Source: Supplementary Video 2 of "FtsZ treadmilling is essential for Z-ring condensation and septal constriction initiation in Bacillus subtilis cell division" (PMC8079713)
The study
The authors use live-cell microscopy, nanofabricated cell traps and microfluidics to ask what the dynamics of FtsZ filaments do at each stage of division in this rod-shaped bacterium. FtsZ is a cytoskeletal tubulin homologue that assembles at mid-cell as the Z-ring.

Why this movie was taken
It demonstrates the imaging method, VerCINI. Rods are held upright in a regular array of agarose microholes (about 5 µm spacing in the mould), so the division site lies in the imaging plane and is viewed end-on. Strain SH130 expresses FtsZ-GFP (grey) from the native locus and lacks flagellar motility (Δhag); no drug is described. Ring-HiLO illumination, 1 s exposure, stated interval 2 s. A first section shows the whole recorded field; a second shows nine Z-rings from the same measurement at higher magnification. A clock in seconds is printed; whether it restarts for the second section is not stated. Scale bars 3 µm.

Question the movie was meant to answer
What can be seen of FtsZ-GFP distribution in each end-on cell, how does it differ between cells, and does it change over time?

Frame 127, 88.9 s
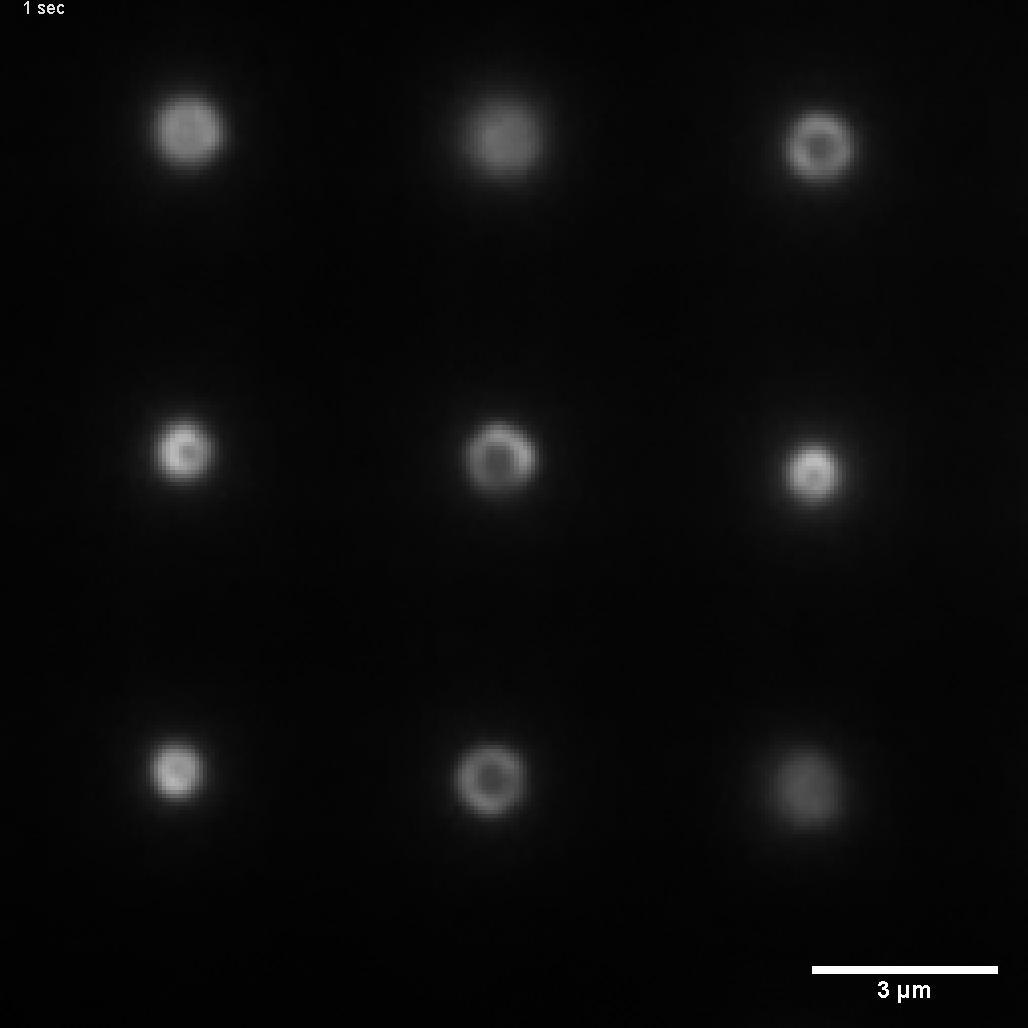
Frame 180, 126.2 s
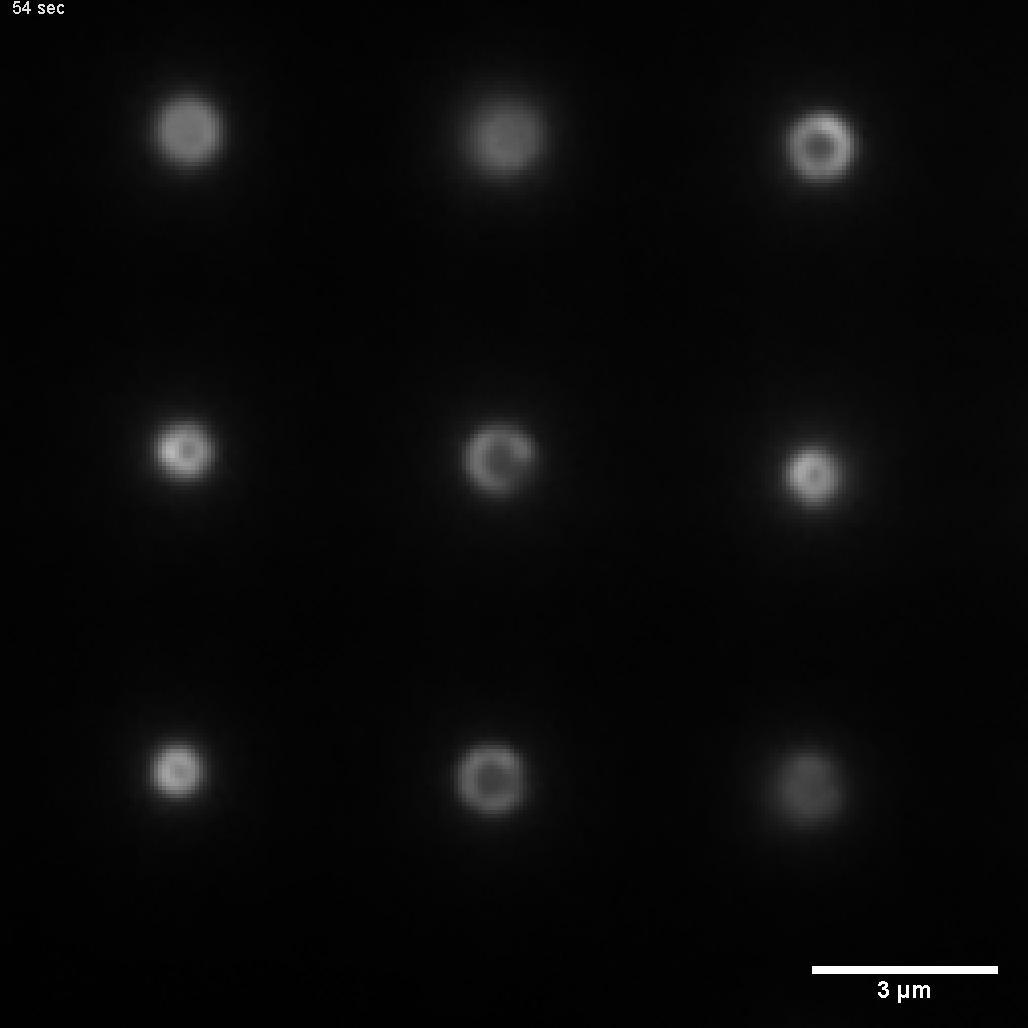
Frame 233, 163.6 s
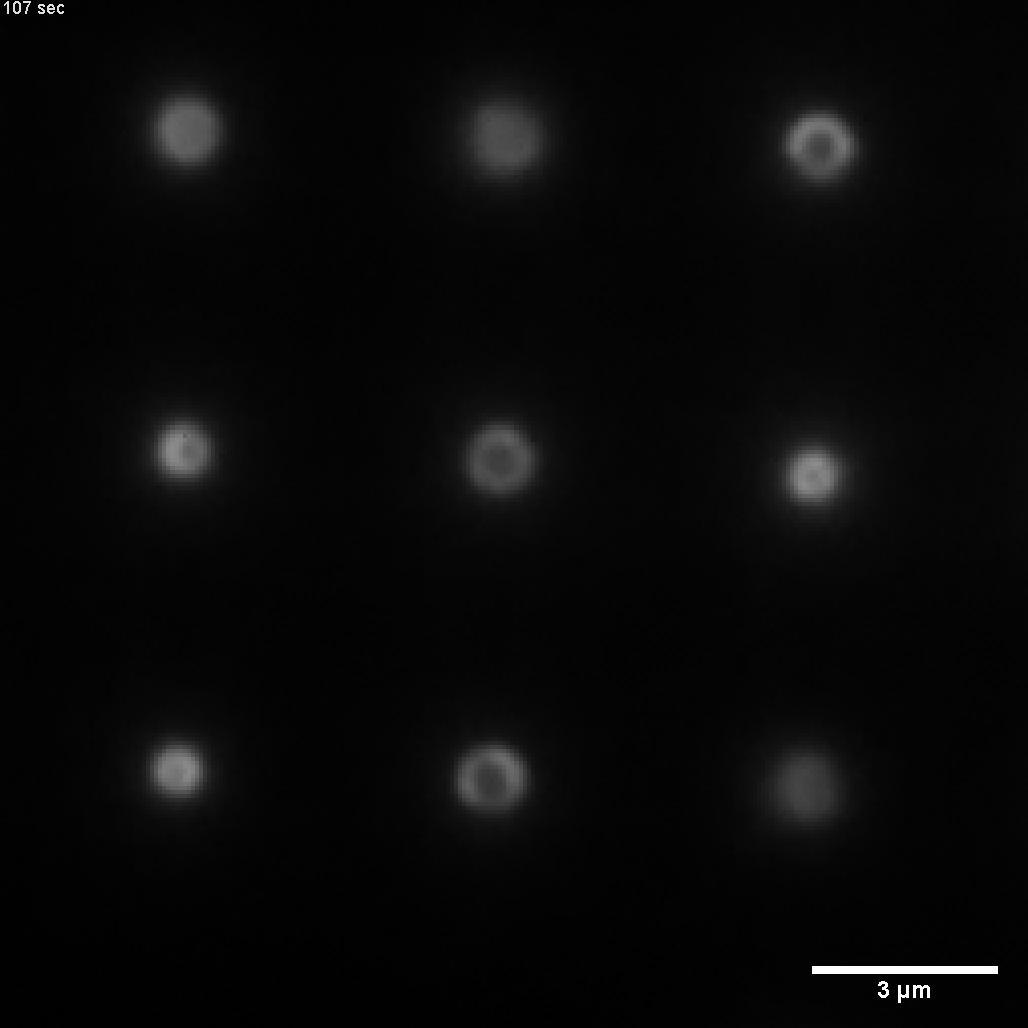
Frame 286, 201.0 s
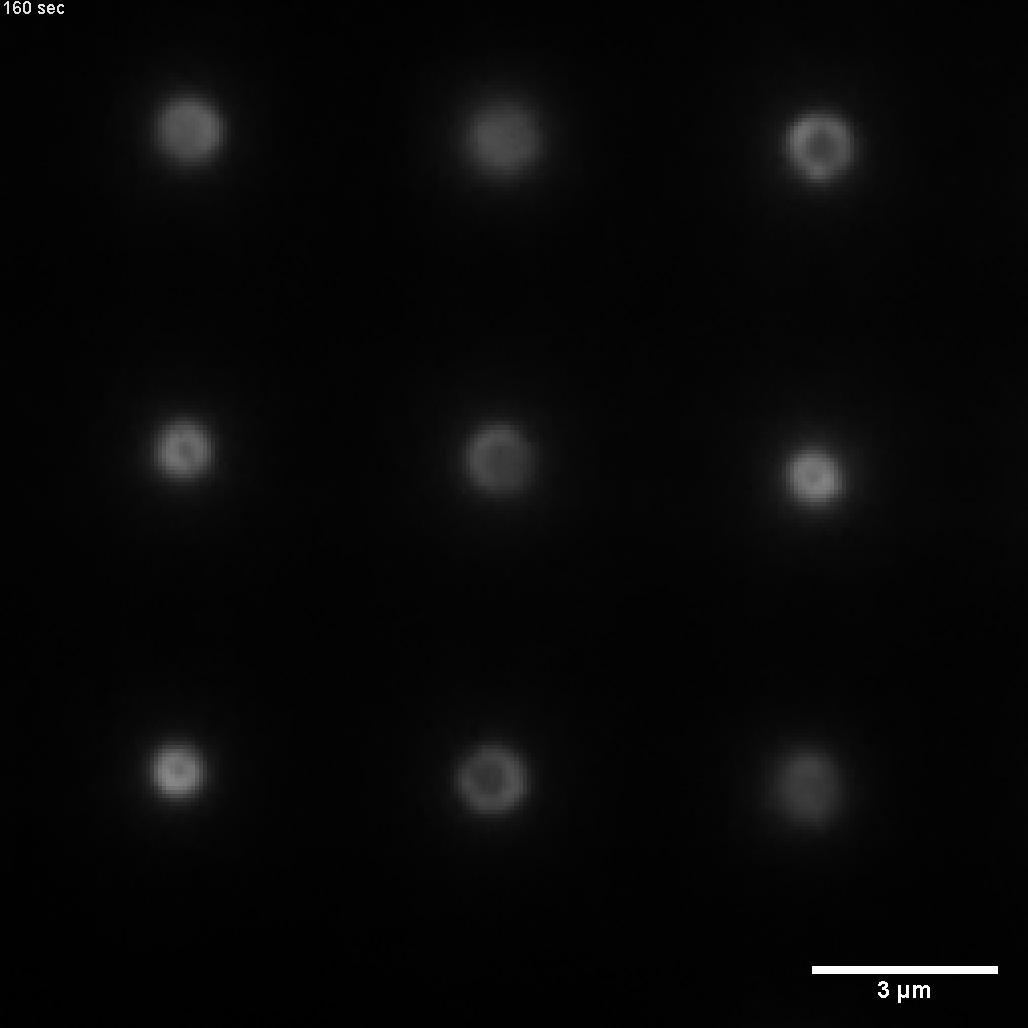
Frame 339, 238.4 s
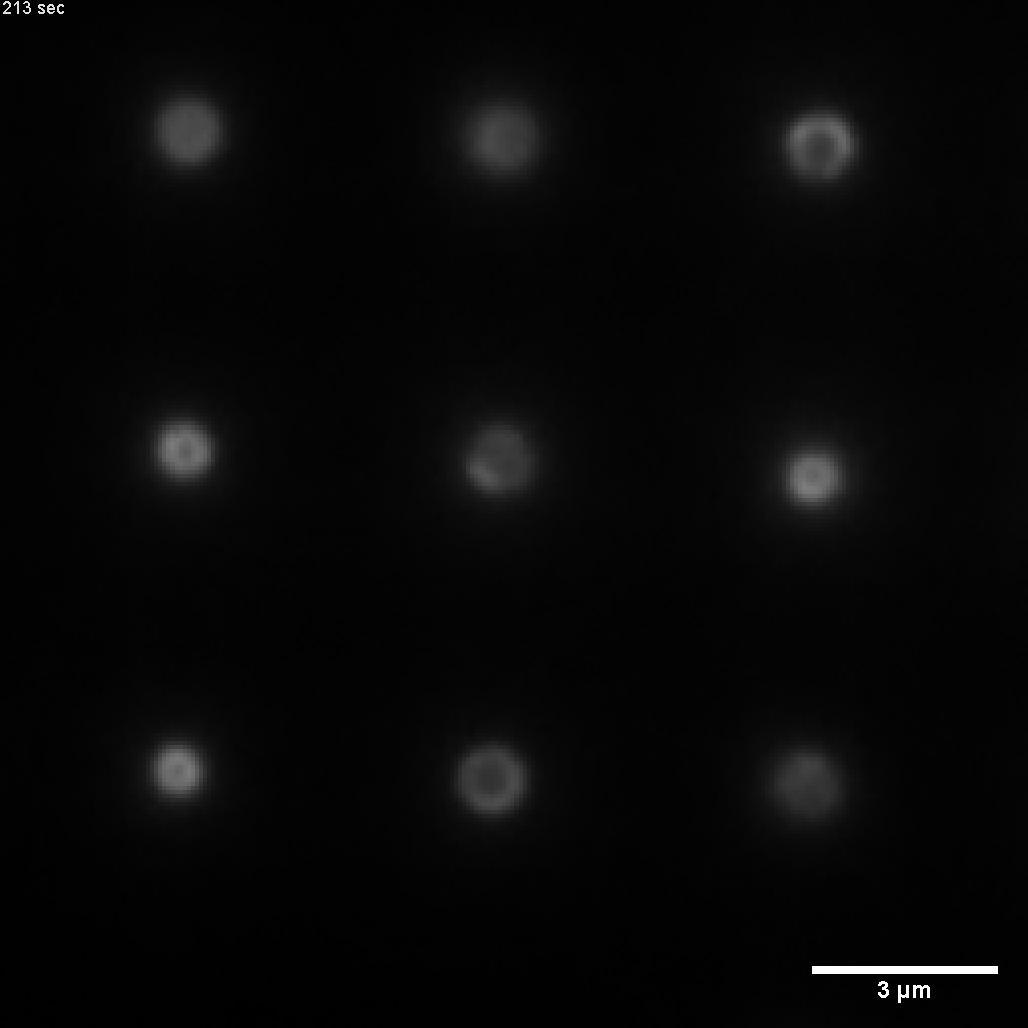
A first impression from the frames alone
A ring appears to regress from a clear annulus to a weak disc with one focus. The cell starts with a clear rim and dark centre, becomes broken, evens out, turns patchy, and ends as a dim disc with one focus at the top. The full-width ring at the upper right keeps its rim and dark centre under the same illumination, so bleaching alone is a poor explanation. If real, an assembling ring can reverse and return FtsZ to the cytoplasm, which is less often considered than one-way condensation. Light stress, slow tilt or movement of the ring out of focus remain possible.

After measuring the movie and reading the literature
A loose early division ring loses its rim
In one bacterium viewed end-on, a full-width patchy ring of the division protein FtsZ fades over about 300 frames into a dim disc with a few sharp spots; whether the ring came apart, spread along the cell or partly left the focal plane cannot be told from this movie.

The early Z-ring of Bacillus subtilis is a loose population of FtsZ filaments around mid-cell that later tightens into one band. Did one cell in this end-on movie go backwards?

First the limit: the tests that would decide are missing. There is no Z-stack or membrane marker for this cell, and light dose was not varied. The lumen test proposed by the first reader was run and did not decide: disc plus halo keeps 76% of its signal, 70-75% in two controls.

The observation is real in one cell, 1 of 3 clear rings in the nine-cell section. A patchy ring with a dark centre ends as a dim disc with a weak spot. Rim-to-centre ratio falls from 1.52 to 0.99 while the other two end at 1.40 and 1.61. The fitted ring signal falls to 18%, against 68% and 82%. The frame stamped 0 s is spliced from late in the run; the run starts at frame 127.

The wide view weakens any claim of uniqueness. Over 101 frames, 15 of 16 clear rings lose some contrast, and a second ring loses proportionally as much as this one, though its rim is still faintly visible. That mild general decline leaves a light effect or unequal bleaching open.

Focus is not fully settled. A blurred early ring fits the late mean profile, and this cell's edge softens. But late spots remain as sharp as early ones, artificial blur broadens them, and neighbours stay sharp. A shift of the whole cell is unlikely; filaments moving along the cell are not excluded.

The paper's side-view Video 1 shows such movement: one band spreads about threefold along the cell and tightens again, with cell total within about 10%. Yet two daughter bands condense one way, and none of four nascent rings in Video 4 vanishes in 120 s. Raw nascent cells in Video 3 and Supplementary Fig. 6 resemble the late central cell, yet contain a ring after background subtraction. So a weak disc need not mean an absent ring.

The paper describes transient nascent filaments and plots fluctuating thickness, but not this cell. FtsZ leaving rings is known in a noc mutant and at poles after division.

Verdict: seen, one ring losing its rim in the imaged plane. Untested, its stage, cause and the fate of its FtsZ. Best reading, instability of a loose early ring, about 55%; a new case of a known kind, with no rate. A Z-stack series with a membrane marker at two light doses would separate the options.

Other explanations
1) Ring, cell, or part of it leaving focus, or tilt (about 25%). For: early profile blurred by 10 px and scaled 0.52 fits the late mean (residual 0.91 against 4.61); outer-edge slope softens 0.105 to 0.075 in MC only. Against: late foci stay sharp while a 10 px blur broadens them; 8 neighbours do not soften, so no stage drift; centroid stable; foci on different sides, so simple tilt unlikely. Sharp foci may be filaments left in plane while the ring sits elsewhere, so not excluded.
2) Light-induced loss (about 15%). For: every cell bleaches; 15 of 16 clear rings in the wide view lose contrast, median kept 0.80, a general trend that a biological fluctuation would not give. Against: TR and BC persist for 299 frames; one ring gains contrast. Dose was not varied, so untested. Background that bleaches more slowly than rim could give the same trend.
3) Bleaching or display scaling alone (about 3%). Against: ring part kept 18% against 68-82%.
4) Polar remnant removed by Min after division (about 2%). For: known (PMC7078482). Against: full width throughout (small remnant expected, inference).

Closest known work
Nearest: PMC8079713 (source; opened): same strain and method; nascent filaments assemble transiently, thickness fluctuates, and Video 1 shows one band spreading and re-condensing. Left as new: an end-on time course of one full-width ring losing its rim.
PMC7858058 (opened): FtsZ leaves a condensed ring as a decondensed spiral, in a noc mutant; wild-type polar rings disappear and re-form at midcell. Differs: mutant or post-division, side view.
PMC7078482 (opened): Min-dependent Z-ring disassembly at poles after division. Differs: polar, after septation.
PMC5108771 (abstract only): Z-ring appears to disassemble on prolonged depletion of late division proteins, restorable. Differs: depletion.
Recalled only: transient E. coli FtsZ assemblies before Z-ring formation; searches did not return it.

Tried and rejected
- Lumen rise as proof of return to cytoplasm: 76% against 70-75%, no decision.
- Total flux as a focus test: no use; disc-like neighbours TL and TC lose 0.41-0.46 too.
- Radial profile alone: compatible with blur.
- MC as the sole outlier in the wide view: withdrawn; a second ring loses proportionally slightly more, and 15 of 16 decline somewhat.
- Video 1 as general support: narrowed to 1 of 3 bands.
- 1 s interval as firm: narrowed after the subsampling control.
- Frame 126 as start state: spliced.
- First automatic peak list had an edge hit; cell positions then set by hand and refined.
- Rim/lumen on the background-subtracted Video 3 panel is meaningless, lumen near zero.

